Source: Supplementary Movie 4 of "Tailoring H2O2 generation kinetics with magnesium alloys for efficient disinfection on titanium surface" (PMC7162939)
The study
The authors want to kill bacteria on titanium with hydrogen peroxide (H2O2) generated by coupling the metal to magnesium alloys. They test plain H2O2 solutions, and then the metal systems, on E. coli and on zebrafish embryos, looking at embryo development, vessels, heart and liver.

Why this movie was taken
It belongs to a set of six (a control and 10, 20, 50, 100 and 200 µM H2O2) used to examine heart function. It shows a living Tg(cmlc2:EGFP) zebrafish embryo at 72 hours post-fertilization (hpf), in which cardiac tissue expresses green fluorescent protein. By the listed order, Movie 4 should be the 50 µM group; the dose is not printed in the frames. Embryos were treated at 6 hpf; the paper describes a 2 h exposure. Single panel, green fluorescence on a dark background. In the study, heartbeats were counted over 15 s. Frame interval, playback speed and scale are not stated.

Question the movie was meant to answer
How does the heart beat at 72 hpf in an embryo exposed earlier to this dose of H2O2?

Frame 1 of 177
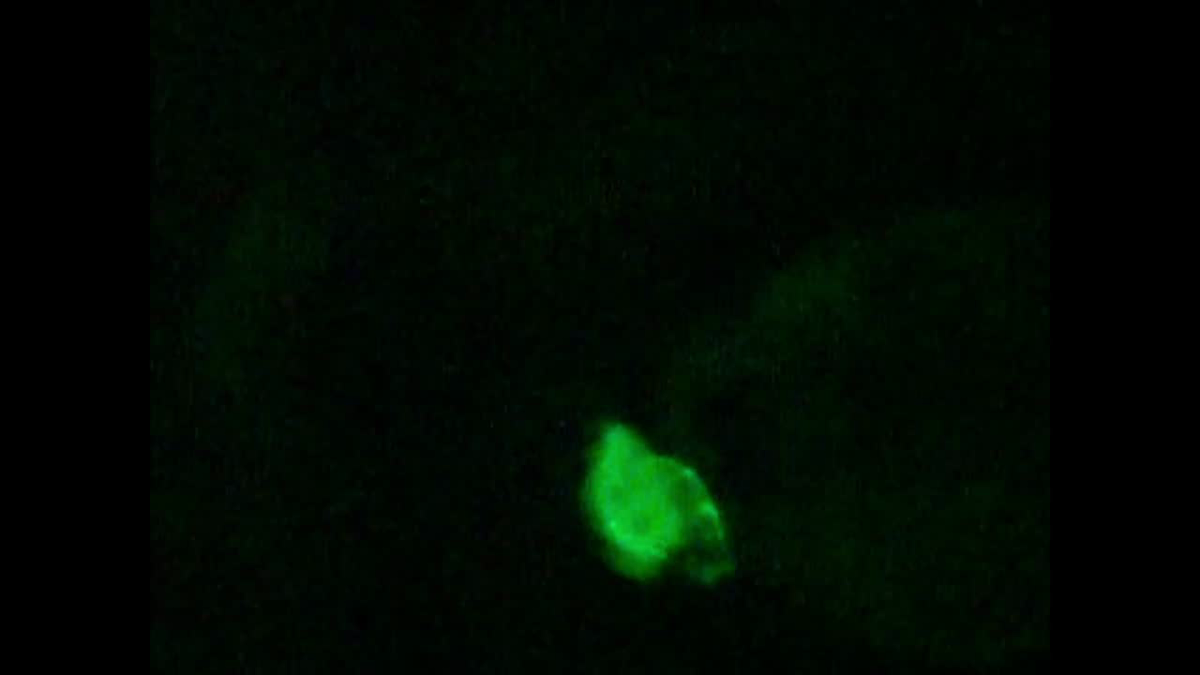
The heart of a 72 hpf zebrafish embryo is the only strongly labelled organ here, because the cmlc2 promoter, which drives a myosin light chain gene, switches on EGFP in cardiomyocytes; blood and endocardium stay unlabelled. By this age the heart tube has normally looped into two chambers in series. In other zebrafish embryos contraction begins at the venous inflow and continues through the atrium to the ventricle [PMC3473062], with conduction slowing at the atrioventricular canal [PMC2430899]. Calcium that enters each myocyte and is released inside it drives the actin-myosin shortening.

The embryo met H2O2 at 6 hpf, during gastrulation, before a heart existed. The movie therefore asks whether a brief early oxidative stress left a lasting defect in heart formation or rhythm, rather than whether peroxide acts on the beating muscle directly.

The heart has formed two distinguishable regions: a compact, bright chamber, probably the ventricle with its thicker myocardium, tapering at one end perhaps toward the outflow, and a dimmer neighbour on the yolk side outlined by a thin bright wall, probably the atrium. The ventricle is evenly bright with no dark lumen between its walls, while the atrium bulges around a dim interior, which would fit an emptied ventricle beside a filling atrium. One frame cannot establish the phase, the rate or any effect of the dose.

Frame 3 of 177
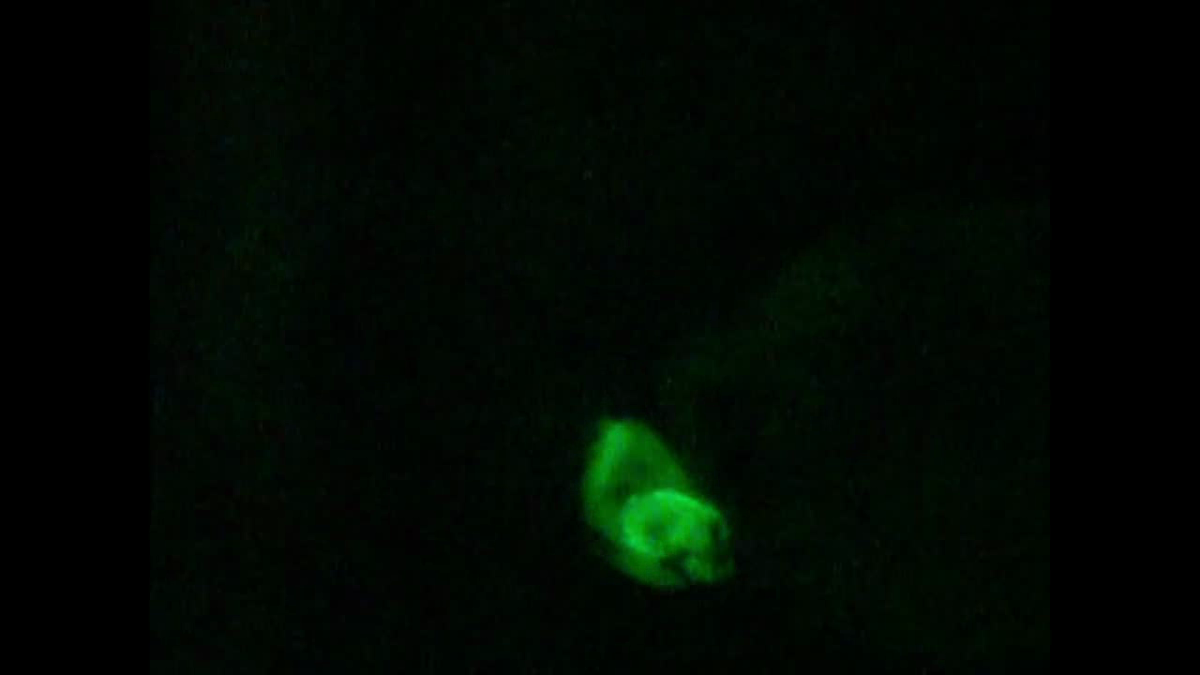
The heart is beating, and a beat runs from the probable venous inflow through its chambers. First, while the atrial wall still bulges, the inflow end of the atrium beside the yolk brightens, draws in toward the rest of the chamber and closes the dim gap there, probably because its myocytes shorten first. Then the whole atrium shrinks into a compact, brighter ring while its partner widens and dims, leaving a darker centre between brighter walls. The simplest reading is atrial contraction filling the ventricle: shortening atrial myocytes pack their EGFP into a smaller area, while incoming blood stretches the ventricular wall and opens an unlabelled lumen.

This fits the first note's chamber identities, with the ventricle narrow before the squeeze and broad after it. They remain provisional, since a contracting ventricle beside a filling atrium could also give a compact ring. Either way, this embryo built two chambers that work out of phase. Rate and regularity need more beats, and any dose effect needs the control.

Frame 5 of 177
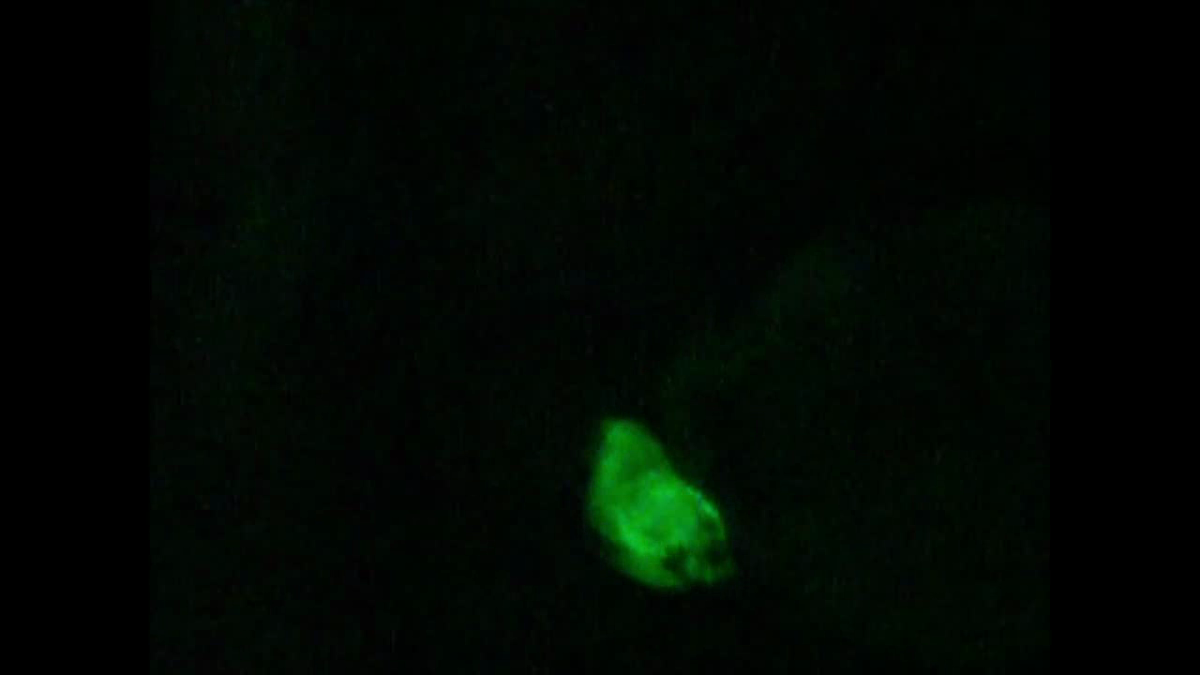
The heart has swung into the opposite phase: the probable atrium relaxes and refills while the probable ventricle begins to eject. The compact atrial ring loses its sharp rim and spreads over its neighbour, as expected when relaxing myocytes are stretched by venous return. Meanwhile the ventricle's outer wall moves slightly inward and its darker centre fills in, which fits myocytes shortening around a shrinking lumen, although the atrium now overlapping it adds signal too. The order, atrial squeeze and then ventricular squeeze, fits the chamber identities and suggests that excitation crosses the atrioventricular canal, although any two alternating chambers would follow one another, so the length of the delay will be the better test.

The pause before this change is one repeated image rather than a rest in the beat. Irregular dark patches near the atrial end persist through both phases, so they are probably overlying pigment cells rather than lumen.

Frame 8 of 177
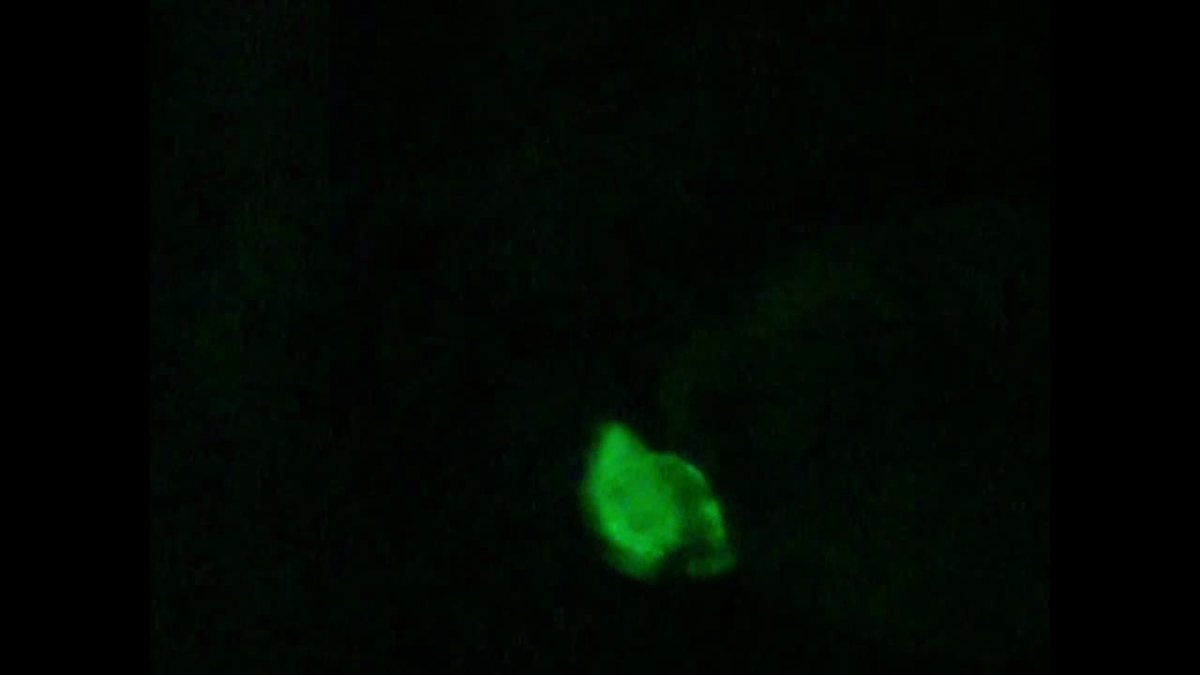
The ventricle has now contracted while the atrium refilled, completing the swing that was just starting. The tapered chamber away from the yolk narrows to its smallest width so far and grows more uniformly bright as its myocytes shorten and pack their EGFP around a smaller lumen, probably pushing blood toward the tapered end. Beside it, the atrium bulges outward over successive frames into a thin bright wall around a dim interior, as expected when relaxed myocardium is stretched by venous return. Ventricular shortening may help by drawing the atrioventricular canal away from the atrium, though flow and valves are unlabelled.

This arrangement closely matches the first frame, so the heart has returned nearly to its starting phase, a little further on.

The ventricle follows the atrium here, so conduction between them appears intact for this beat. Rhythm and any lasting peroxide effect remain untested.

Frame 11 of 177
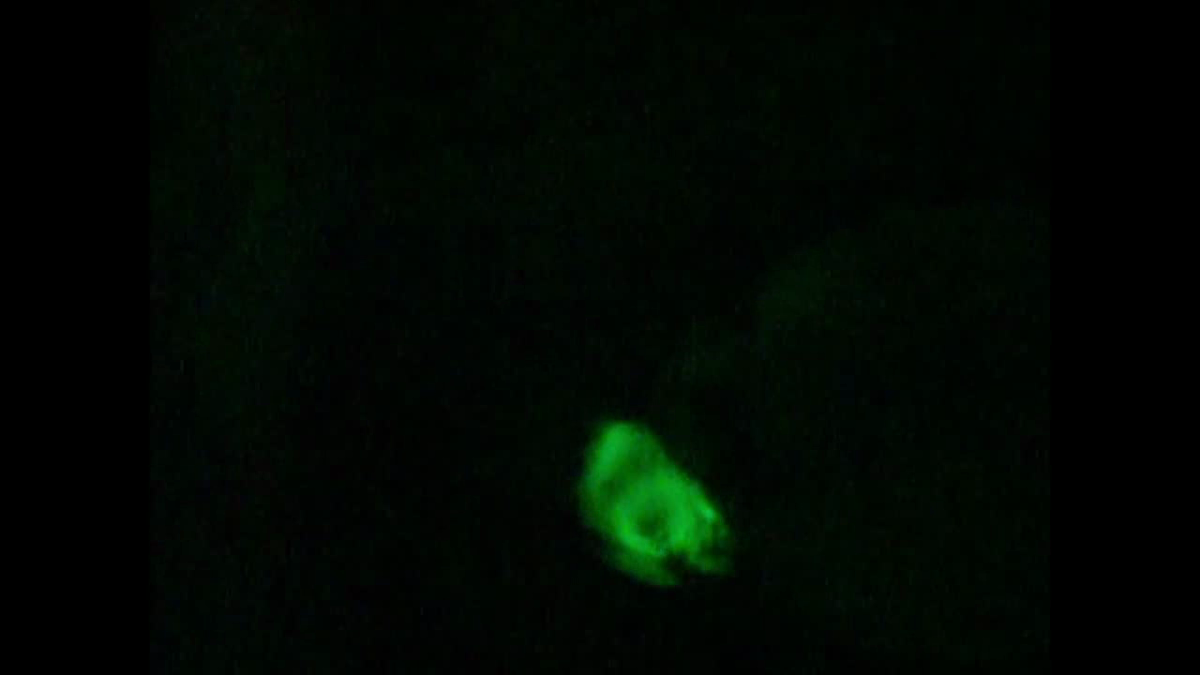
The heart has begun its next beat: the atrium empties again as the ventricle relaxes and fills. The atrial wall facing the yolk, which had bulged outward, is drawn in so that the notch between the chambers almost disappears. The ventricle broadens at its tapered end, and a darker band opens between its walls, as expected when calcium is cleared from the cytosol, myocytes lengthen and unlabelled blood separates the walls. The arrangement held still before this swing only because one image was repeated three times.

A bright ring with a dark centre now stands out where the chambers overlap. Earlier notes called it the contracted atrium, but a fainter ring was already there during ventricular contraction, so it may partly be the atrioventricular canal seen end-on.

This phase resembles frame 3 but comes slightly earlier in the beat, because the atrium is not yet as compact and the ventricular lumen not as open. The cycle is therefore a little longer than eight frames, with atrium and ventricle still alternating. One repeat cannot establish regularity, and without the frame interval it gives no heart rate.

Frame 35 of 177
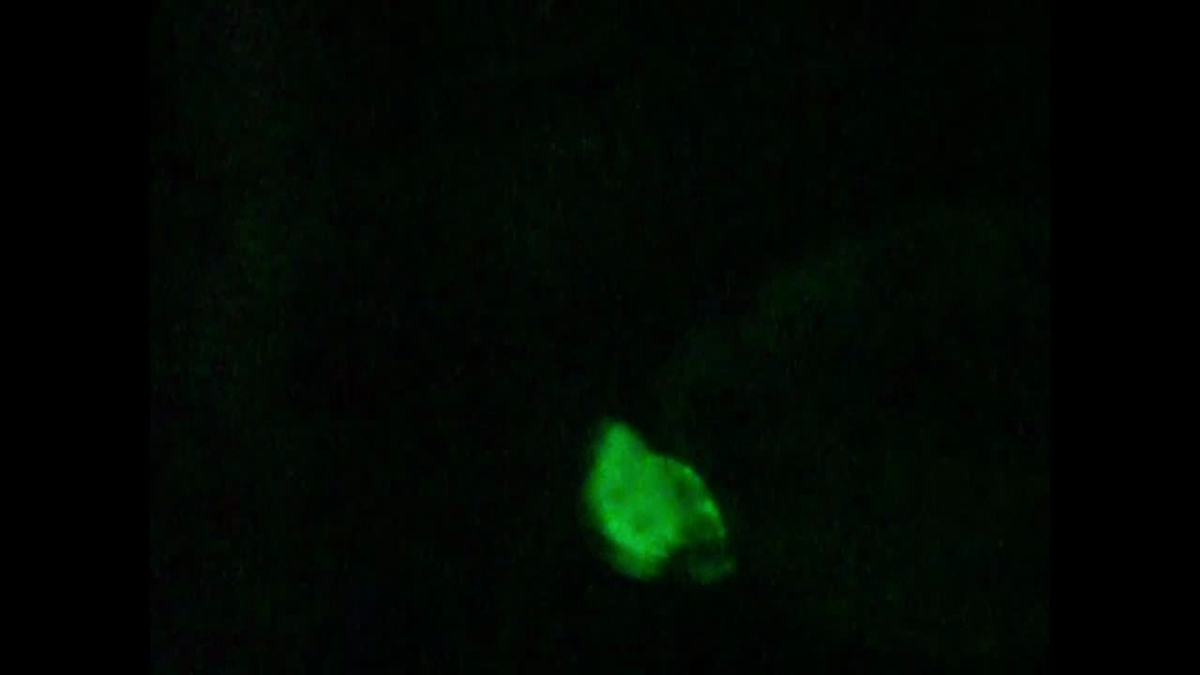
The heart keeps the same two-chamber sequence a few beats later, with no visible loss of coordination. In the latest cycle the ventricle contracts beside a full atrium. The atrium then shrinks into a compact bright mass while the ventricle broadens and dims, and finally the ventricle narrows again as the atrial wall bulges out around its dim lumen. One ventricular squeeze follows the atrial squeeze, so atrioventricular conduction appears intact for this beat too. Both chambers reach shapes close to those of earlier beats, with no sign of progressive dilation or weakening, although shape is only a rough guide to pumping.

Similar ventricular phases now recur after about nine frames, in line with the estimate of a little over eight.

The dark centre of the ring at the chamber overlap moves slightly toward the atrium as the atrium shortens and back as the ventricle contracts, and it is most distinct while the atrium is emptying. This favours an open atrioventricular canal being pulled by each chamber in turn, but overlapping walls could mimic it.

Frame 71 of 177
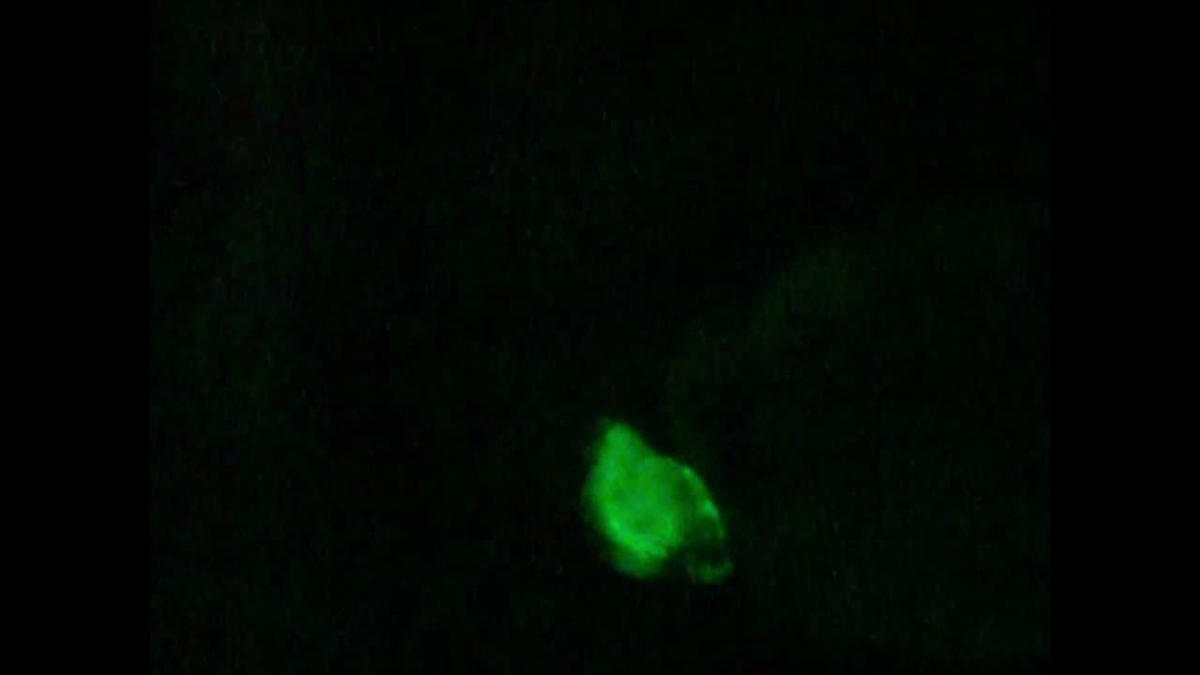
The heart keeps beating in the same coordinated way, and its working state has not visibly changed since the last note. It again holds a narrowed, bright ventricle beside a refilling, thin-walled atrium, and both chambers have nearly the outlines they had then. In the latest beat the atrium empties within about three frames, then refills over at least four as the ventricle contracts. Fast shortening followed by slower filling is expected when excitation spreads rapidly through coupled myocytes and relaxation waits on calcium removal. Repeated images leave only four or five distinct views of each beat, which blurs this timing.

The beat still takes about nine frames, and the match across 36 frames fits four regular beats, with no dropped ventricular contraction in the cycle seen here.

The sharp outer rim formed at peak atrial emptying looks like the contracted atrial wall itself. The dark spot inside it persists through every phase, however, so it may still be the atrioventricular canal seen through the atrium. Any peroxide effect on rate still needs the frame interval and the control.

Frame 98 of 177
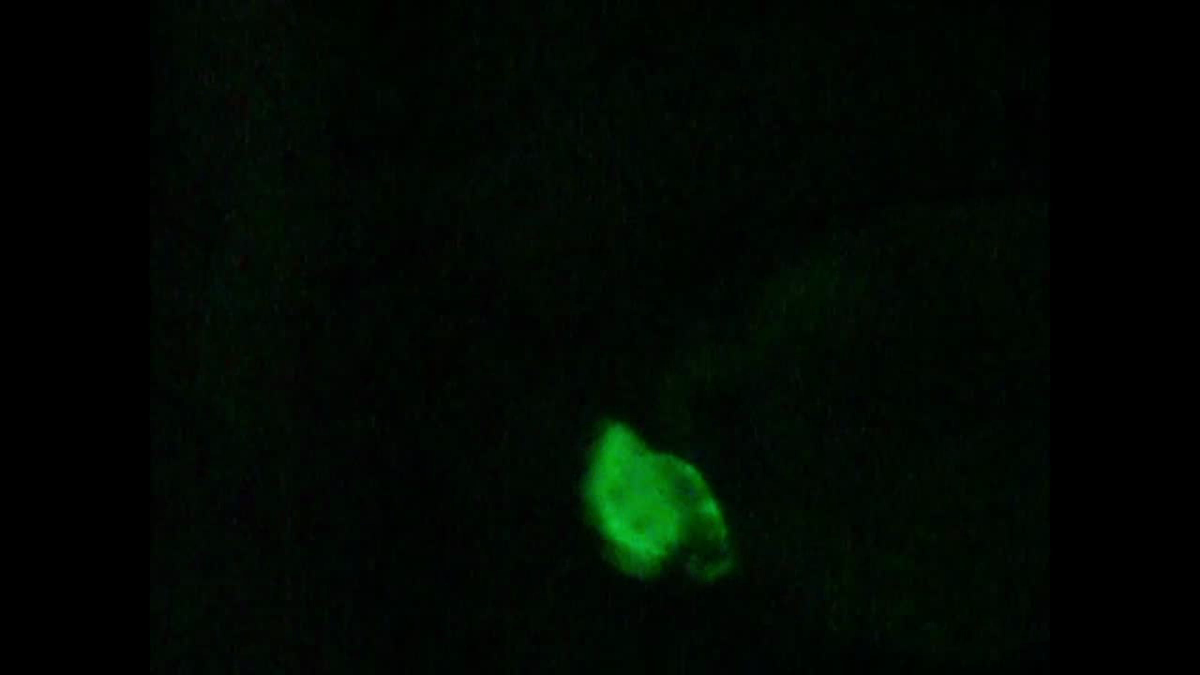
The heart still runs the same coordinated beat, and its working state has not visibly changed. It again pairs a narrowed, bright ventricle with a refilling, thin-walled atrium, and both chambers keep nearly their earlier outlines, so pumping shows no obvious decline.

In the latest beat the full atrium begins to brighten at its inflow end, then closes toward a compact ring while the ventricle opens around a dark lumen. The ventricle then shortens over the next several frames as the atrium re-expands. The main atrial squeeze falls between two successive distinct images, about a fifth of a beat apart, so it is quick. This fits rapid spread of excitation through coupled atrial myocytes, but the sampling cannot show that it is shorter than in the beat described before.

The 27 frames since the last note fit three beats of about nine frames, so the rate has not changed. One ventricular contraction again follows the atrial one, with no sign of conduction block in this beat.

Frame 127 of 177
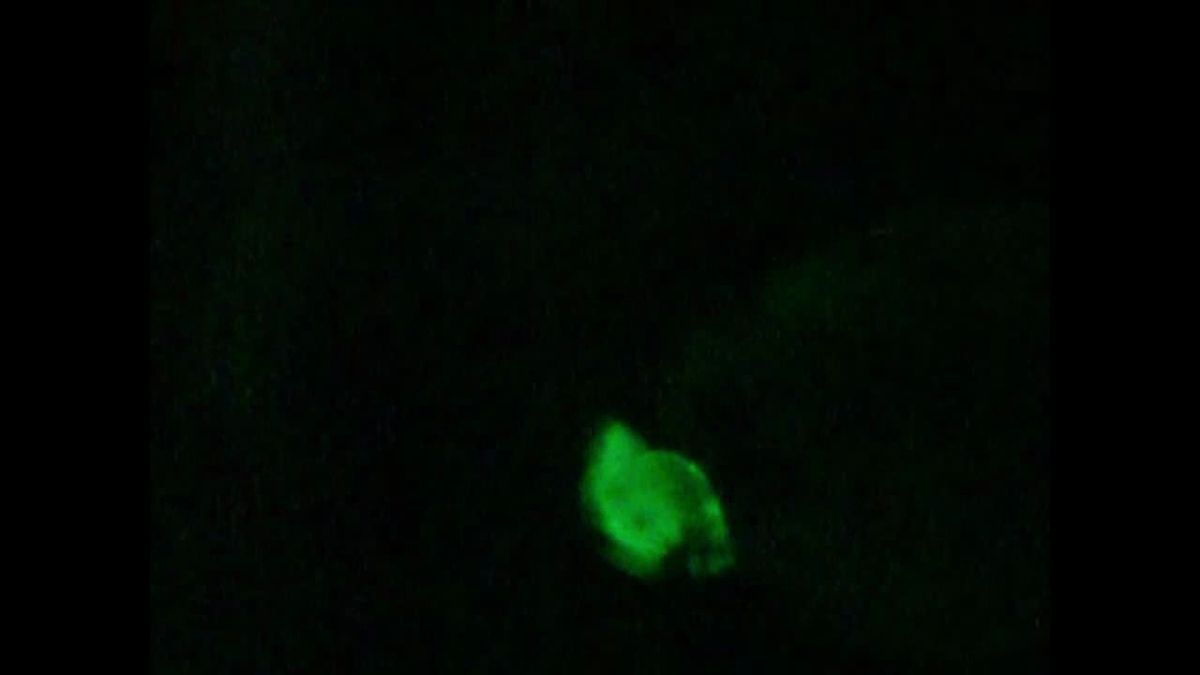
The heart is still pumping with the same atrium-then-ventricle order, about three beats on, and shows no lasting change. It again has a narrowed ventricle and a thin-walled atrium, now slightly fuller than before, a difference of phase rather than chronic enlargement.

In the latest beat the full atrium collapses between two successive images as the ventricle opens around a dark lumen. The atrium then re-expands while the ventricle shortens. Just before that collapse, the yolk-side end of the atrium brightens, draws in, and its dim gap partly fills, while the main outer wall is still bulging. The same end has now begun to draw in again, although it has not yet brightened. This could be contraction beginning at the venous inflow, where zebrafish pacemaker cells form a ring [PMC3473062], but movement under the pigment could look alike.

The spacing still fits about nine frames per beat, with no dropped ventricular contraction in this cycle. Any peroxide effect on rate remains unresolved.

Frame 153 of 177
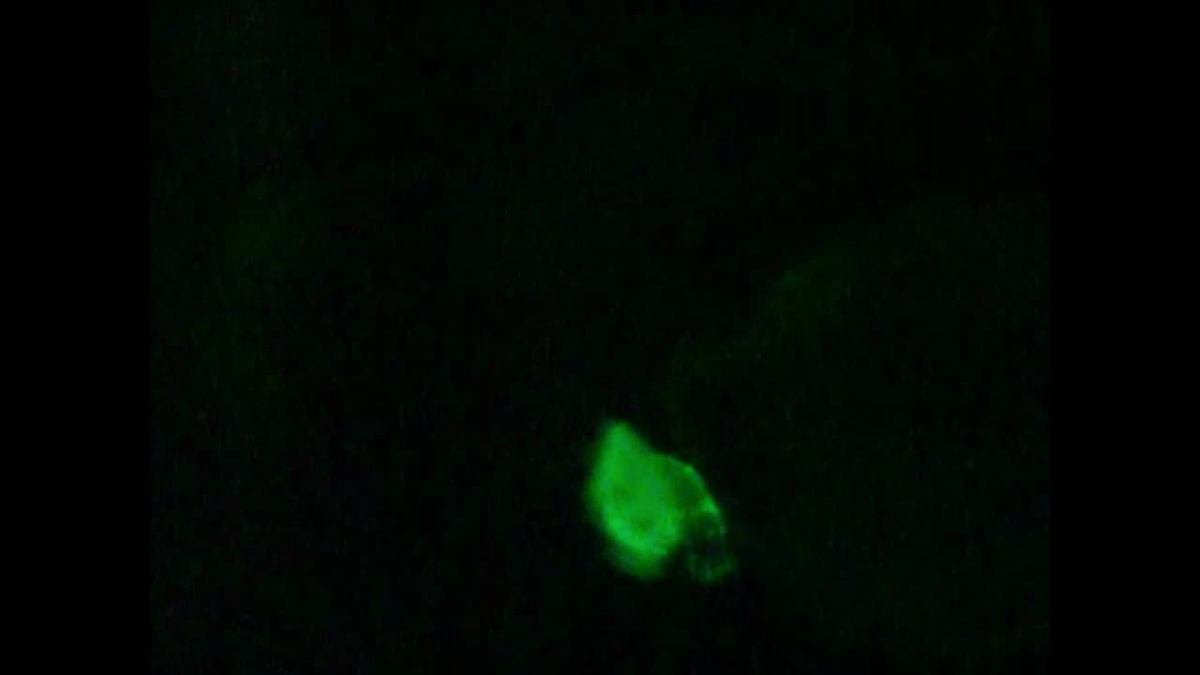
The heart still delivers one ventricular contraction after each atrial contraction, and its working state has not visibly changed over about three more beats. The ventricle is again narrowed and evenly bright beside a refilling atrium. The atrium is slightly less full than in the last note, which is a difference of phase.

In the latest beat the atrial squeeze is caught at an intermediate stage. The bulging wall is first drawn in as a dark band opens in the ventricle, then the atrium closes to a compact ring beside a broad, dim ventricle. Earlier beats that seemed to collapse in one step were sampled on either side of this stage. A squeeze over a few frames fits myocytes shortening progressively as they push blood across the canal.

One beat before that, the inflow end again brightens and pulls in while the atrium is fullest, so this recurs with the beat. Late filling should push that end outward, so early contraction is the better reading, though movement under pigment could contribute.

This cycle takes about nine frames, with no sign of slowing, block or dilation. Subtle dose effects on rate remain untested.

